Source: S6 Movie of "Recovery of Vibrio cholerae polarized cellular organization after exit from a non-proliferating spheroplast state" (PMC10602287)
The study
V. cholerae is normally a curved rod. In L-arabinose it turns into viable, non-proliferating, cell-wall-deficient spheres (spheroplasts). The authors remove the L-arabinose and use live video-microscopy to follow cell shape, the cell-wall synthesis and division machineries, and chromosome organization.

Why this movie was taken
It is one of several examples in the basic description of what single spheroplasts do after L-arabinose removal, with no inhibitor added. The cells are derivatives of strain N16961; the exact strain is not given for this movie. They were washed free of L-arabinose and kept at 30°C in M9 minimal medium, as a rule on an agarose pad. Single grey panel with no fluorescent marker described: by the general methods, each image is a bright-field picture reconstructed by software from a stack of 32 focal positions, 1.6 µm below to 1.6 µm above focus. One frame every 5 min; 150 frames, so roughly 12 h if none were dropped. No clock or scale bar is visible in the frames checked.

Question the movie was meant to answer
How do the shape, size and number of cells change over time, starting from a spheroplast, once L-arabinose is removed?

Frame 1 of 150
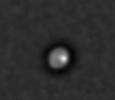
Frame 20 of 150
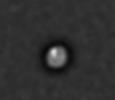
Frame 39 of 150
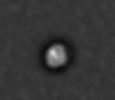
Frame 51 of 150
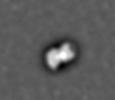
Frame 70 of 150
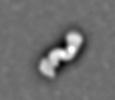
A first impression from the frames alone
The sphere-to-tube conversion may be mostly surface expansion at nearly constant volume, with real volume growth starting later. Seen: projected area rises by about 85% between frames 51 and 70, and length nearly doubles. A deep sphere is replaced by a narrower tube with two lobes. Geometry: if the founder is roughly spherical and the tube roughly round in section, rough outline estimates give a volume at frame 70 only modestly above the founder's, while surface area rises much more. Inference: the first rod-forming phase could be limited by envelope supply (peptidoglycan and membrane) while biomass barely changes, so 'growing fast' would really be a correction of surface-to-volume ratio. That would also change the reading of the lag, because a cell can be metabolically slow until after the tube exists. The estimate is crude: blur inflates widths and the third dimension is not shown.

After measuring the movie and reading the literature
Sphere-to-tube change: mostly reshaping, plus some growth
As one wall-deficient Vibrio cholerae sphere becomes a tube, its estimated surface doubles while its volume rises by roughly a third to 60%, so reshaping explains over half of the new surface, but the volume is not constant and may already be rising before the tube is finished.

The decisive tests, height from z-stacks and dry mass, cannot be run on this file. What follows is an estimate for one cell, with three sister movies for comparison.

A sphere must gain surface per unit volume to become a rod. The first reader proposed that the elongation at frames 51-70 is mainly this, at nearly constant volume, with growth later. The observation holds: area rises 82-84% and length doubles.

I modelled volume and surface by setting local height equal to local width. Smooth shapes of known volume are recovered within about 10%, but notched or branched shapes are read 6-40% too low. That failed control matters. It means the flat volume at frames 40-54 may be artificial, and that growth from the waisted frame 51 to frame 70 (x1.5-1.7) is overstated. I therefore rely on the round founder against the tube: surface x1.92-2.02, volume x1.33-1.61 for three contours. Growth at constant shape would supply 30-45% of the log rise in surface; reshaping supplies the rest.

So the reader is right that surface outruns volume and that area exaggerates growth, but "nearly constant volume" fits only the most extreme erosion (V x1.03), which leaves an implausibly thin tube. I cannot say whether growth during elongation already has its later rate: volume rates are 0.29-0.36 per hour from frame 51 and 0.23-0.48 later, depending on the window.

In sister movies, S1, S2 and S8 (3 of 3) gain about 40% in modelled volume while near-round, which goes against growth waiting for the tube. The main cell gains hardly any in that stage. S1 later shows flat volume with rising surface, which favours the reader, but in a branched body where the model reads low.

In S1 and S2 the outline excludes most periplasm, so outer-membrane surface is not measured. Whether envelope supply limits the process, or metabolism lags, is untested. Replication foci double in other cells that are still round (Fig 4), which speaks against complete inactivity in those cells.

The source paper describes this recovery type and, in its eight figures viewed, plots no volume or surface. The nearest opened work measures volumes of regenerating E. coli giant protoplasts; walled E. coli leaving stationary phase show volume ahead of surface. What is left is a geometric expectation seen in one more organism.

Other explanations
1. The reader's full version (nearly constant volume until the tube exists, growth later): about 15%. For: S outruns V; volume at frame 70 is only moderately above the founder; S1 frames 46-70 look similar; extreme erosion gives V x1.03. Against: three plausible contours give x1.33-1.61; S2 and S8 grow before any rod.
2. Reshaping at constant volume at frames 40-54, then growth: about 35%. For: V flat while S rises. Against: a bias of 6-30% expected for such notches could hide a true rise.
3. Founder flattened under the pad: about 20%, untested. It would make the true volume rise larger.
4. Tube flatter or narrower than assumed: about 15%, untested. It would make the rise smaller and favour the reader.
5. Outline is not the whole cell: shown in S1 and S2, where only 3-13% of red-only periplasm area but 98-100% of green lies inside the outline. The surface measured is that of the cytoplasm; applied to the unmarked main cell this is inference.

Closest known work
Nearest opened: PMC6463199, E. coli giant protoplasts regenerating rods, volumes from sphere/cylinder fits; same kind of estimate, but much larger cells whose dividing members shrink, and no surface-against-volume timing found in the passages read. PMC8009875 (opened): walled E. coli leaving stationary phase, surface synthesis lags volume by about 10 min; same question, opposite order. PMC10350831 (opened): E. coli surface grows with biomass even without wall insertion; walled rods, dry mass measured. PMC3240611 (opened): fission-yeast spheroplasts, no volume passage found. Not opened: PMC9437589, PMC4401780. Left as new: only a rough S and V curve for one V. cholerae spheroplast, which follows from geometry.

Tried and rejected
Claim of my first draft that volume grows through elongation at the later colony rate: withdrawn, because the frame-51 shape is undercounted, the later rate varies from 0.23 to 0.43-0.48/h with window, and colony area is not volume. Green fluorescence in S1/S2 as a protein proxy: one focal plane, saturation, changing brightness. Summed bright-field intensity: contrast drifts. S16: internal hole breaks the model. S29: poor contrast, moving cells. Volumes after frame 88: crowding and an implausible fall.

